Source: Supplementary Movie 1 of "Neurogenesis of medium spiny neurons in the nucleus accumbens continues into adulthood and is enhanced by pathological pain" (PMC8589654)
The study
The authors ask whether young neurons born in the ventricular-subventricular zone (V-SVZ, a stem cell region along the lateral ventricle) of postnatal and adult mice reach the nucleus accumbens (NAc, part of the ventral striatum), and what becomes of them there.

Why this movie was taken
It is live imaging of an acute 200 µm sagittal brain slice from a P42 5HT3A-EGFP mouse, with no other treatment. EGFP (green) labels V-SVZ-derived neuroblasts (small, unipolar or bipolar) and also mature interneurons (large cell bodies, complex dendrites). The single panel covers the anterior-ventral V-SVZ (labelled SVZ, between the two straight white lines) and the NAc (labelled). Coloured lines are manually tracked paths of individual cells, added by the authors; coloured dots mark the end of each path. Each frame is a maximum projection of a confocal stack, taken every 5 min for 4 h with a 20x objective. Scale bar 50 µm.

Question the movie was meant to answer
Do EGFP-labelled cells in the V-SVZ and the NAc change position over time, and if so, how and in which directions?

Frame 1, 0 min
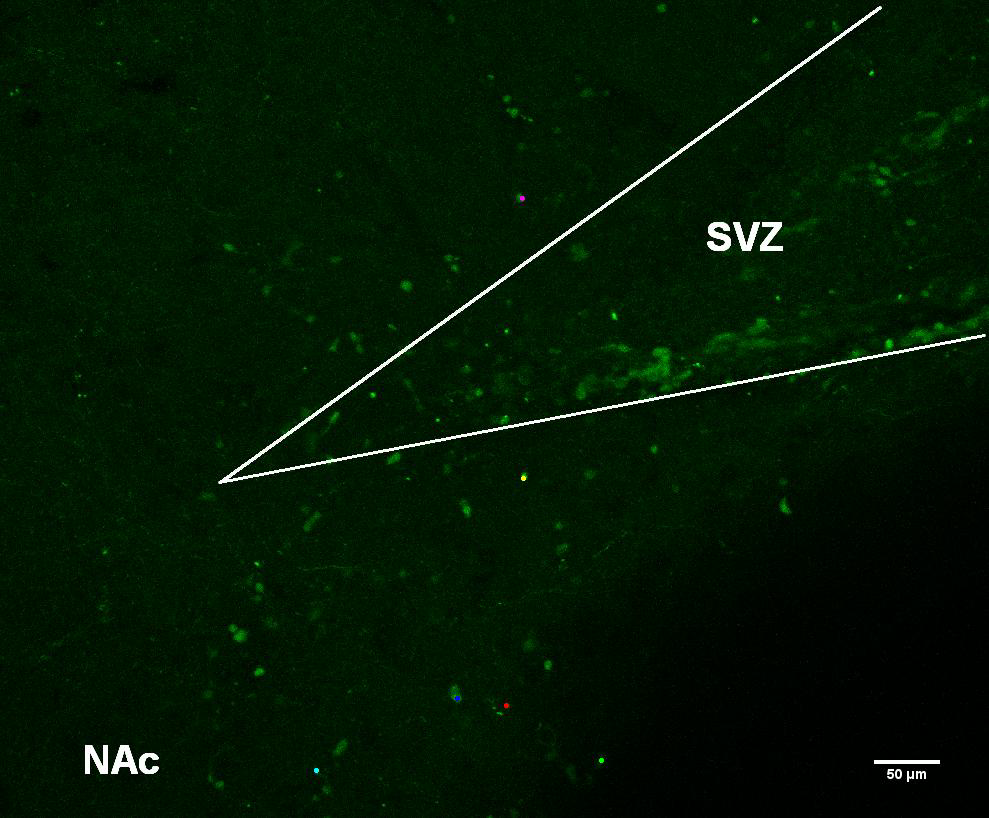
In the V-SVZ, stem cells along the lateral ventricle produce transit-amplifying progenitors and then neuroblasts. From other work, most of these neuroblasts migrate in chains, sliding over one another within glial sheaths along the rostral migratory stream to the olfactory bulb. Each one extends a leading process, then pulls its nucleus forward in a jump driven by microtubules and actomyosin, and rests before the next. This slice, from a young adult, asks whether some leave that route for the NAc, moving singly through mature striatal tissue.

At the start, the EGFP-positive cells are densest inside the V-SVZ, where they form elongated, partly merged clusters running along its length, especially near its ventral border; this arrangement fits neuroblast chains. Outside it, EGFP cells are sparse and mostly solitary, scattered toward and within the NAc. Many have small, round or slightly elongated bodies, the size expected of neuroblasts. A few show a process, most clearly a unipolar cell near the V-SVZ's anterior tip, but the reporter also labels mature interneurons and most bodies show no process yet, so identity is uncertain for most. The six cells chosen for tracking all begin outside the V-SVZ, most on the NAc side. One frame cannot separate migrating from settled cells; displacement over the next hours, in jumps or steadily, will help do so.

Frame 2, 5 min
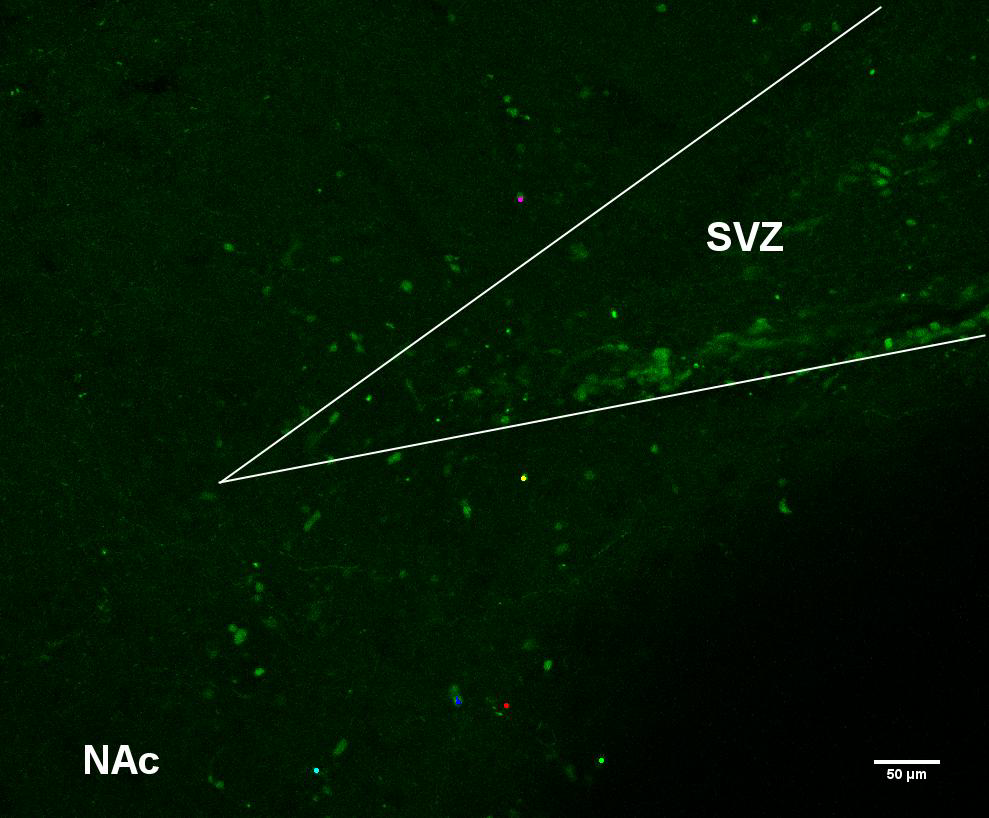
Most EGFP-positive cells hold their positions over these first five minutes. The V-SVZ clusters keep their outline, and the scattered cells beyond them remain almost where they were. Among the tracked cells, at most a couple of micrometres separates successive positions, too little to distinguish migration from tracking uncertainty. One small, bright EGFP-positive object near the narrow anterior end of the V-SVZ shifts by roughly 4 µm toward that end, but a single step of this size does not establish directed migration, and its compact shape leaves its identity uncertain.

This pause does not mean the cells have settled. In the rostral migratory stream, neuroblasts average tens of micrometres per hour, with rests between nuclear jumps, so a resting neuroblast and a mature interneuron can look equally still over five minutes. A resting cell may still be probing with its leading process: the unipolar cell near the V-SVZ's anterior tip keeps its process extended while its body stays put. The stable surroundings also suggest little slice drift, so later displacements of individual cells should be interpretable.

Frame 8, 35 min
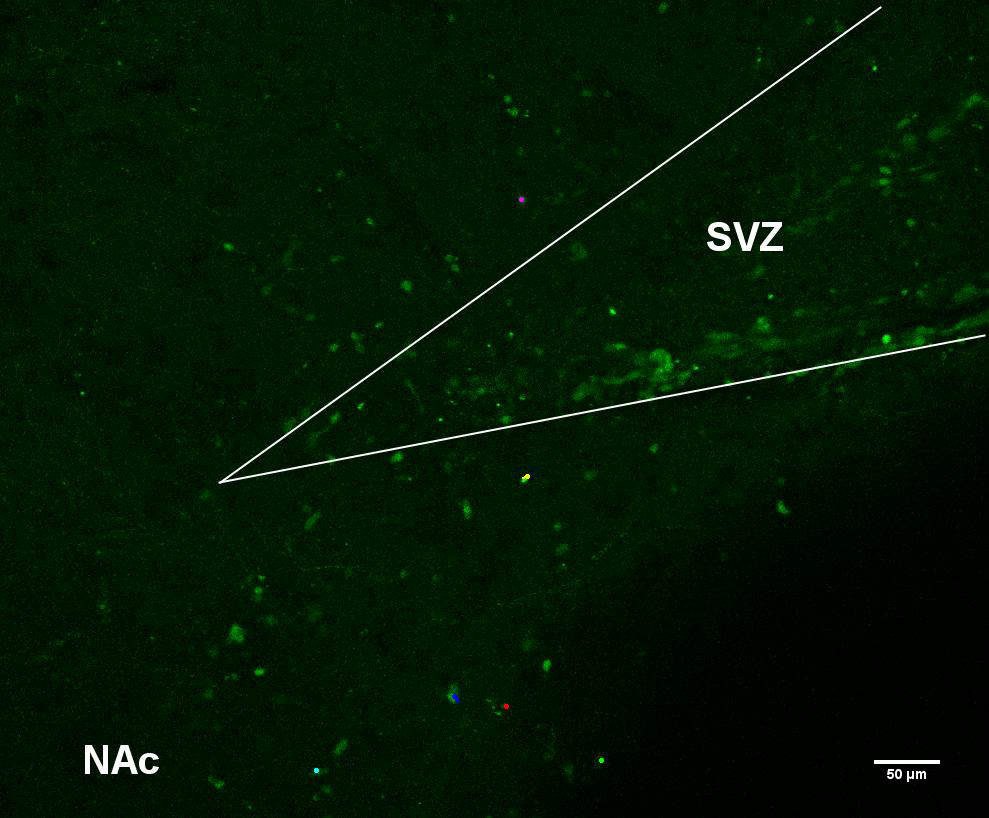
Neuroblasts in the V-SVZ chains are shifting against one another while the chains stay in place. In the posterior ventral strand, a rounded EGFP-positive cell travels about 14 µm anteriorly along the strand over these 35 minutes, while a very bright neighbour ahead of it stays put, so migration here is a matter of single cells and not of the whole strand. Along the dorsal strand, a nearly continuous EGFP-positive band breaks into more separate bodies, and the neighbouring small group changes its spacing, whereas the large ventral cluster keeps its position. That fits cells sliding along a shared path at different times, though overlapping cells moving in depth could contribute.

The small, bright object near the anterior end of the V-SVZ is now roughly 8 µm farther toward that end. Its consistent direction strengthens the case for movement, though without a visible leading process it could still be a fragment or another cell type.

Outside the V-SVZ, the tracked cells show no clear migratory jump: two have shifted only about 3 µm, one slightly toward the V-SVZ border, and the others hold still. They may be in long rests, or slowed by dense mature tissue; thirty minutes cannot show that they have settled.

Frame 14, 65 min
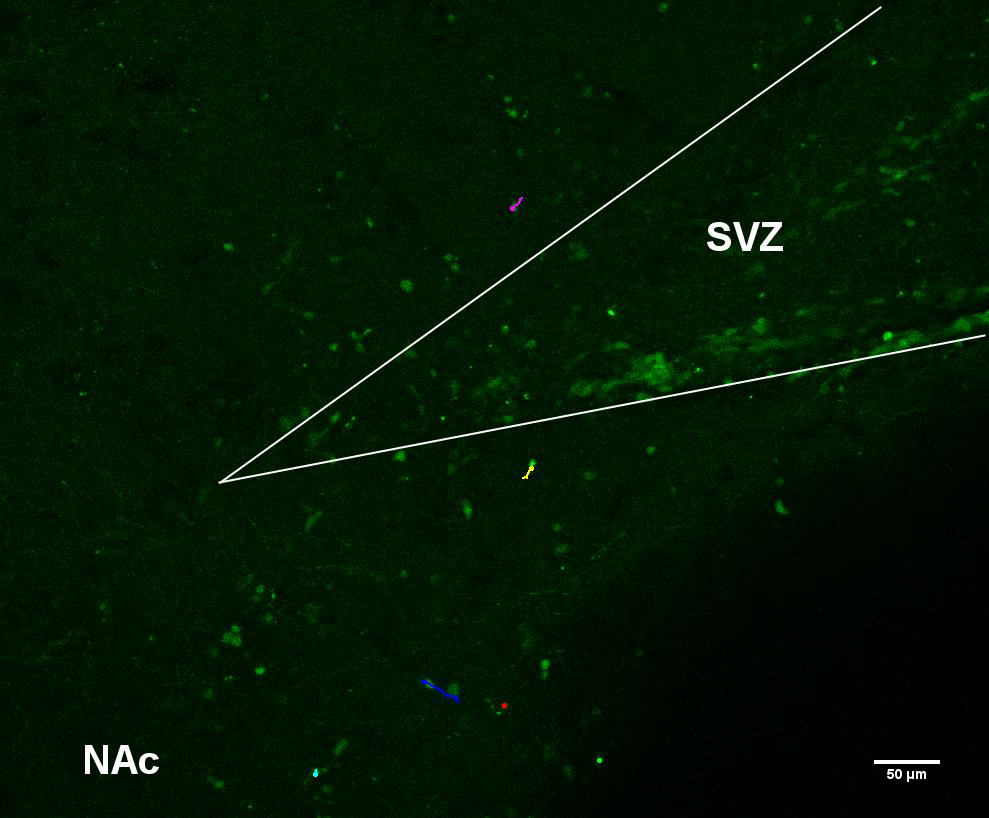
Three of the six tracked cells outside the V-SVZ have now clearly begun migrating, so their earlier stillness was rest rather than settlement. The fastest, inside the NAc, leaves a stationary EGFP-positive neighbour and covers nearly 30 µm in half an hour, anteriorly and dorsally, with a faint process ahead of its body. It advances unevenly, with little gain around 45-55 min; this speed and rhythm fit a neuroblast alternating nuclear jumps with rests. The cell dorsal to the V-SVZ holds until about 55 min, then moves roughly 9 µm, nearly parallel to the border. The cell ventral to it moves about 8 µm toward the V-SVZ from about 50 min. Their different timings and directions, beside stationary cells, rule out slice drift and suggest individual migration. The other three bodies barely move, but the most anterior NAc cell is not idle: by 65 min it has grown a process about 11 µm anteriorly and ventrally, probably a leading process.

Within the V-SVZ, cells travel both ways. The rounded cell in the posterior ventral strand gains another 15 µm or so anteriorly, while the lower of two bright dorsal cells moves about 12 µm posteriorly and dorsally, trailing away from its partner behind a process pointing that way. The large ventral cluster changes shape in place.

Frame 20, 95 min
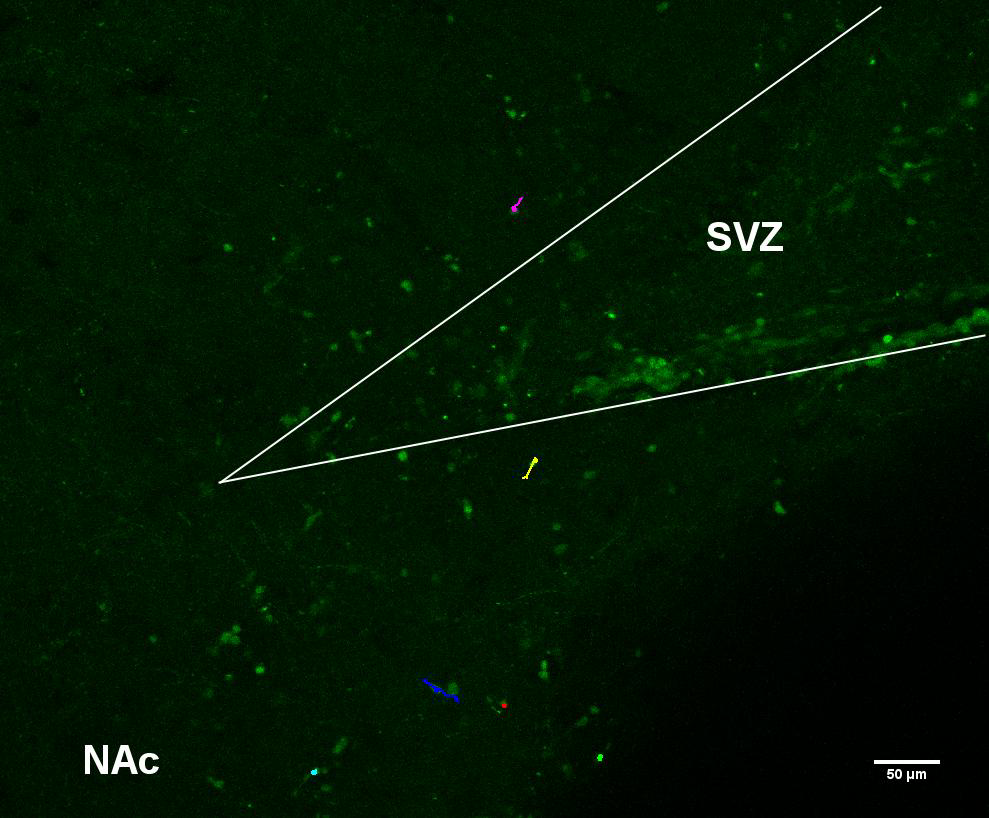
The migrating cells outside the V-SVZ have largely entered rest, and the fastest has turned back. That NAc cell stays near the anterior end of its path for much of the interval, then retraces roughly 10 µm by 95 min, toward the stationary neighbour it had left. A neuroblast can probably reverse by withdrawing its leading process and extending another at the opposite pole, though its own poles are hidden by the track here. The cell ventral to the V-SVZ gains about 7 µm toward the border by around 75 min, then pauses; the dorsal cell barely moves. The most anterior NAc cell keeps its body still while its process lengthens to about 20 µm, so this rest is active exploration. Near the dark region posterior to the NAc, two further EGFP-positive cells brighten into view without crossing the plane, probably by rising from depth or a focal shift.

Within the V-SVZ, the rounded cell in the posterior ventral strand passes its stationary bright neighbour and reaches the drawn ventral border by about 85-95 min, having travelled roughly 50 µm since the start, about 33 µm per hour. The EGFP-positive area just outside that border has about tripled, so neuroblasts are probably already gathering there. The ventral cluster resolves into more separate bodies, and a small group near the anterior end lengthens obliquely across the zone.

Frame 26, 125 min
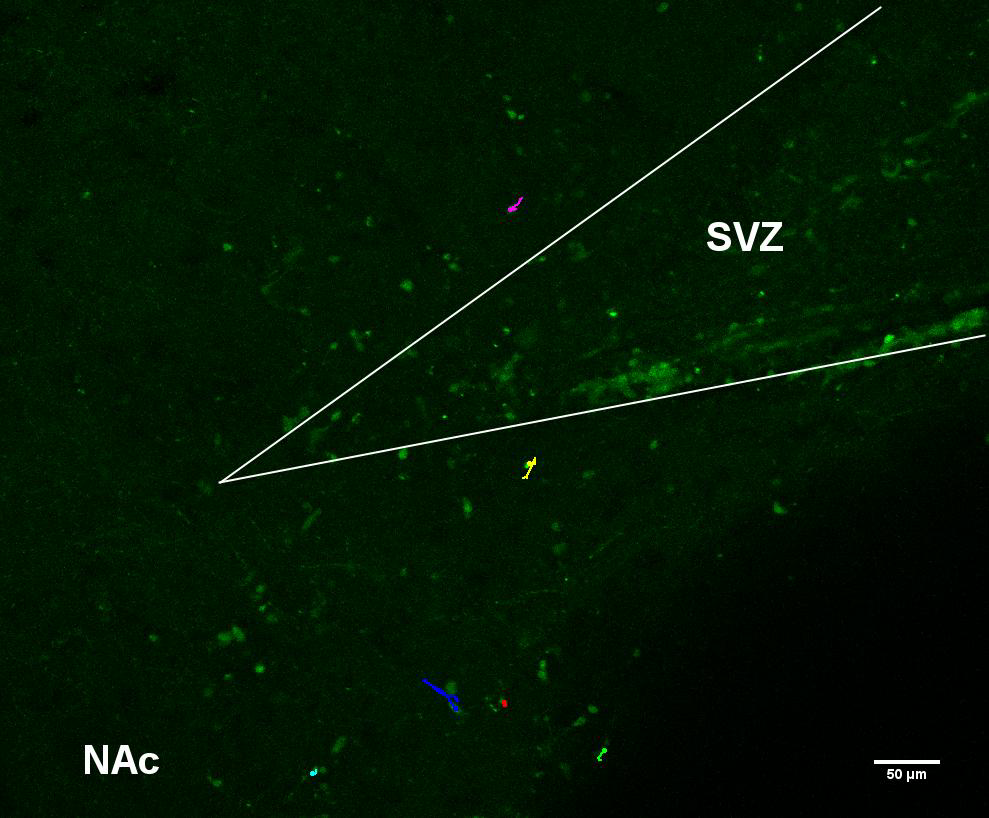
The fastest NAc neuroblast completes its reversal behind a new leading process. It travels about 20 µm posteriorly and ventrally, passes its stationary neighbour and ends slightly beyond its starting point, so its total path is long but its net gain small. From about 110-115 min a short process points posteriorly and ventrally ahead of the body, so the old rear has become the front; the centrosome and actomyosin contraction were probably reorganised to match, though neither is labelled.

A fourth tracked cell, the one nearest the dark region posterior to the NAc, shows the usual order. A short process appears dorsal to its resting body by about 95 min, and at around 110 min the body moves roughly 6 µm toward it. The most anterior NAc cell has extended its process to about 25 µm and still holds its body in place. In migrating olfactory interneurons, stretching of the leading process raises membrane tension and triggers actomyosin contraction at the rear (PMC11790904), which could set this delay. The cell ventral to the V-SVZ backs about 5 µm, which argues against a steady attraction toward the V-SVZ. The remaining bodies shift 2 µm or less.

Within the V-SVZ, dorsal cells regroup into a longer oblique strand and a curved group. The cell that had reached the ventral border comes to rest there, and the large ventral cluster stays put.

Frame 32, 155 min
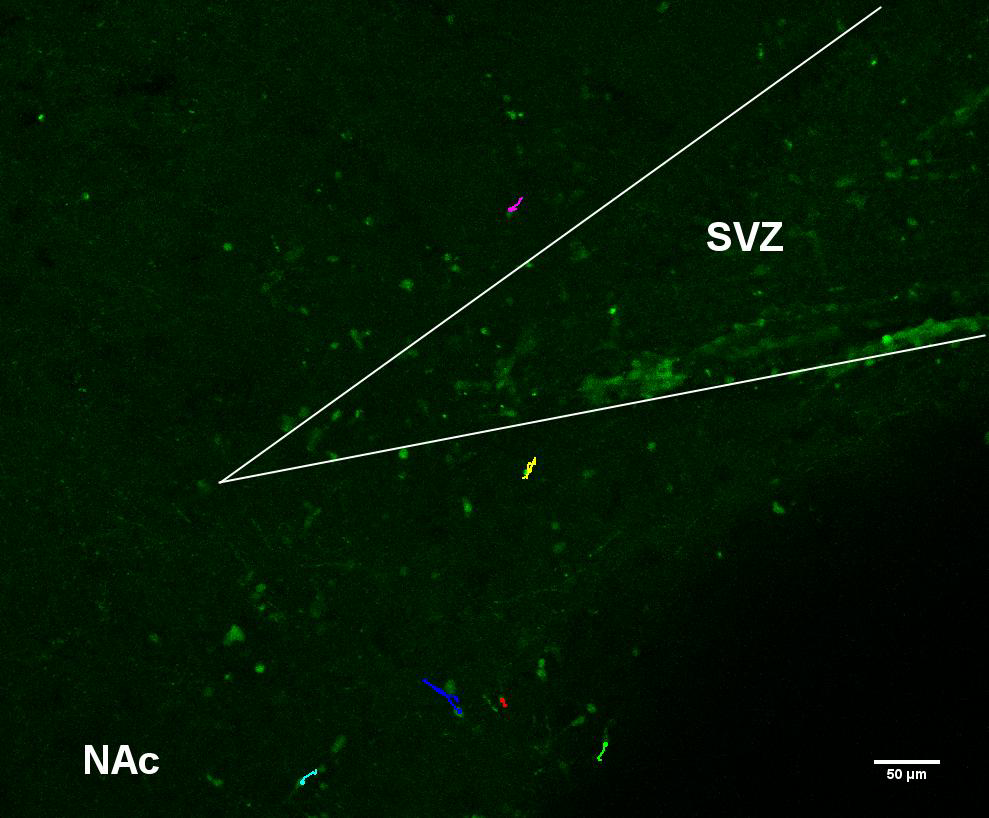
A fifth tracked cell, the most anterior one in the NAc, ends more than two hours of near-stillness by pulling its body along the process it had already laid down. The body starts forward at about 145 min and moves roughly 11 µm anteriorly and ventrally by 155 min, on the line the process had marked since about 65 min, and the process ahead shortens as the body closes on it. That is the sequence expected of a neuroblast: the leading process explores first, then the nucleus and soma are drawn forward, although the nucleus is not labelled. In other migrating neurons, somal translocation starts once the leading process reaches a threshold length (PMC11790904); the long wait here could reflect that, or denser tissue.

The other cells again act independently. The one nearest the dark region gains about 5 µm dorsally behind its own process, while the cell ventral to the V-SVZ drifts some 4-5 µm farther from the border, further evidence against sustained attraction to the V-SVZ. The earlier fast NAc cell largely rests, and the remaining two move little.

Within the V-SVZ, the dorsal curved group straightens into a row along the zone, and the posterior ventral strand becomes brighter and more continuous beside a bright cell that stays put. Neuroblasts are probably crowding in along this chain, though changes in depth could contribute.

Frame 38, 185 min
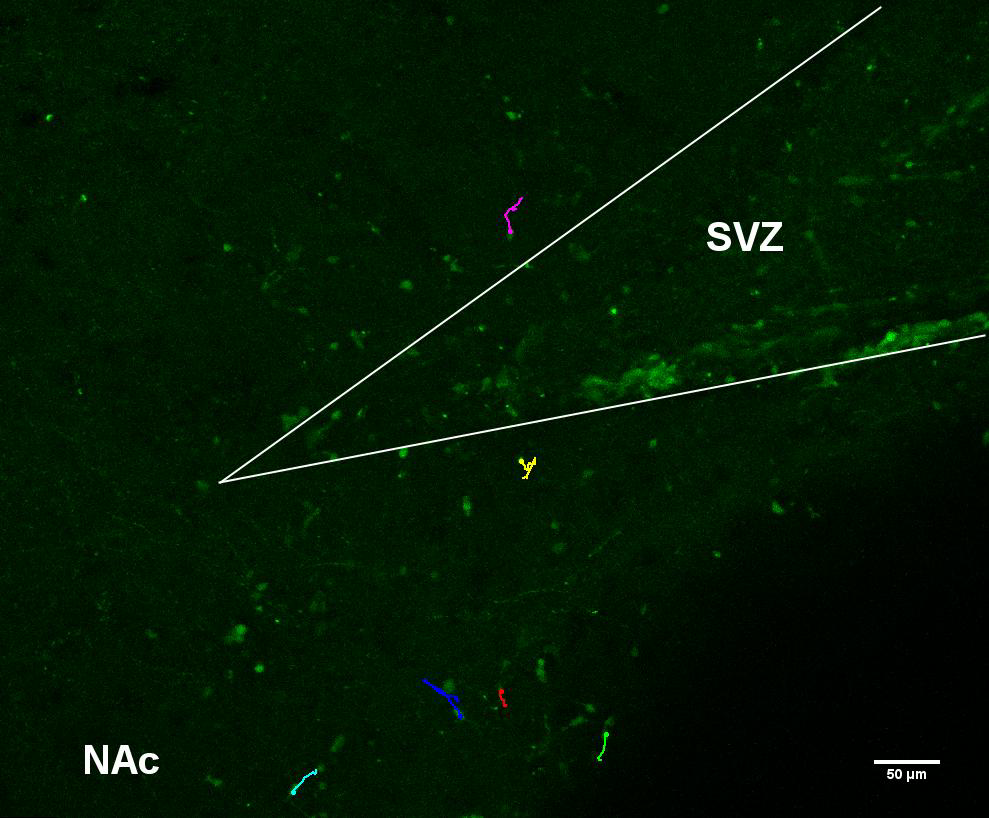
The sixth tracked cell, just posterior to the fast NAc cell, now leaves rest and moves about 7 µm dorsally, so every tracked cell has shown some displacement, though this one's is modest. The cell dorsal to the V-SVZ turns and moves about 17 µm ventrally toward the border in two bursts, one by about 165 min and another near 175-185 min, with a pause between, as expected for nuclear jumps separated by rest. The cell ventral to the V-SVZ reverses again, going about 8 µm anteriorly and dorsally. The most anterior NAc cell holds its course for another 10 µm with a process still ahead of it, and the cell nearest the dark region goes on dorsally by about 7 µm. Such mixed persistence and turning suggests locally steered exploration.

Along the posterior ventral border, a branched EGFP-positive structure becomes distinct from about 165-170 min, extending just outside the V-SVZ while the EGFP-positive tail that had lain there shrinks. It could be a neuroblast leaving the chain with a branched leading process, but movement in depth could also reveal it, and its later path is needed. Posterior to it, a small solitary EGFP-positive cell also comes into view outside the V-SVZ, probably rising from depth. The large ventral cluster again changes shape in place.

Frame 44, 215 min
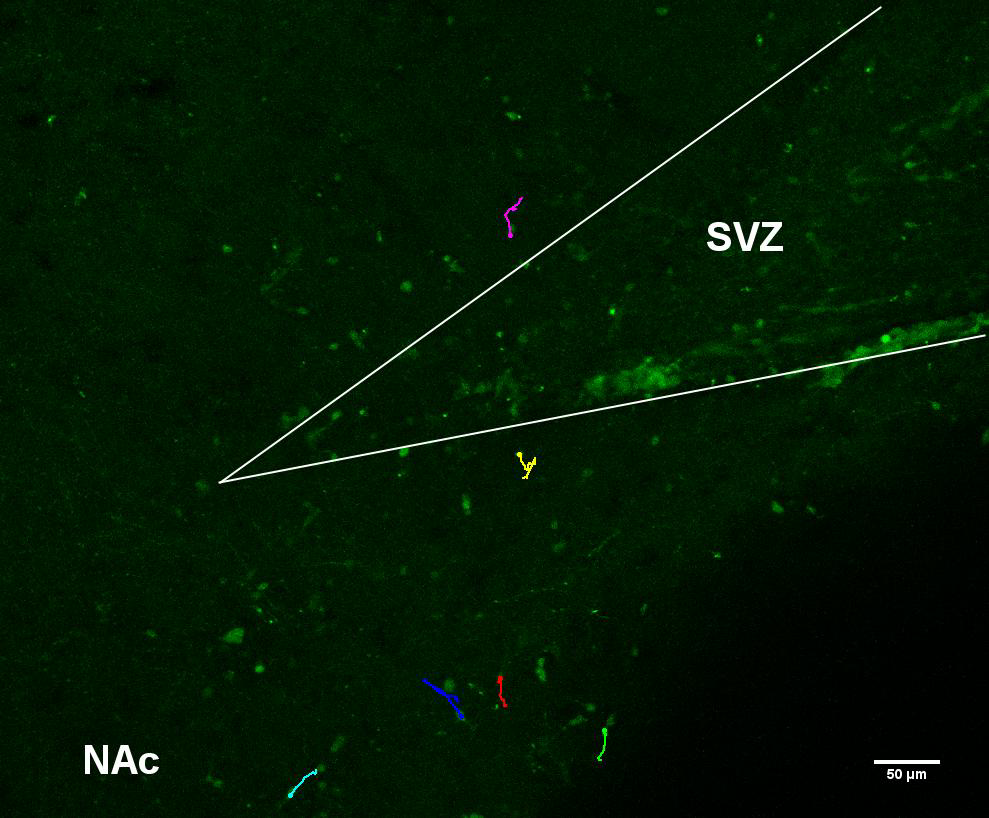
The posterior ventral strand now appears to send neuroblasts across the V-SVZ's ventral border as a group. Its anterior end advances from about 190 min and by about 205 min reaches the branched EGFP-positive structure. The EGFP-positive area just outside the border nearly doubles over the interval, and by 215 min strand and structure form one continuous, thicker wedge that ends just outside the V-SVZ, while a bright cell in the strand moves only about 4 µm. The branched structure itself stays put, so it looks less like a lone neuroblast departing than a leading cell or foothold that followers reach. Chain cells probably slide along one another, perhaps guided by a vessel, though cells rising from deeper tissue could also fill the gap.

Outside the V-SVZ, the cell just posterior to the fast NAc cell keeps moving dorsally by about 10 µm, a faint process pointing ahead of it, confirming its earlier modest departure as sustained migration. The cell ventral to the V-SVZ moves about 5 µm back toward the border. The other four shift 4 µm or less, largely resting.

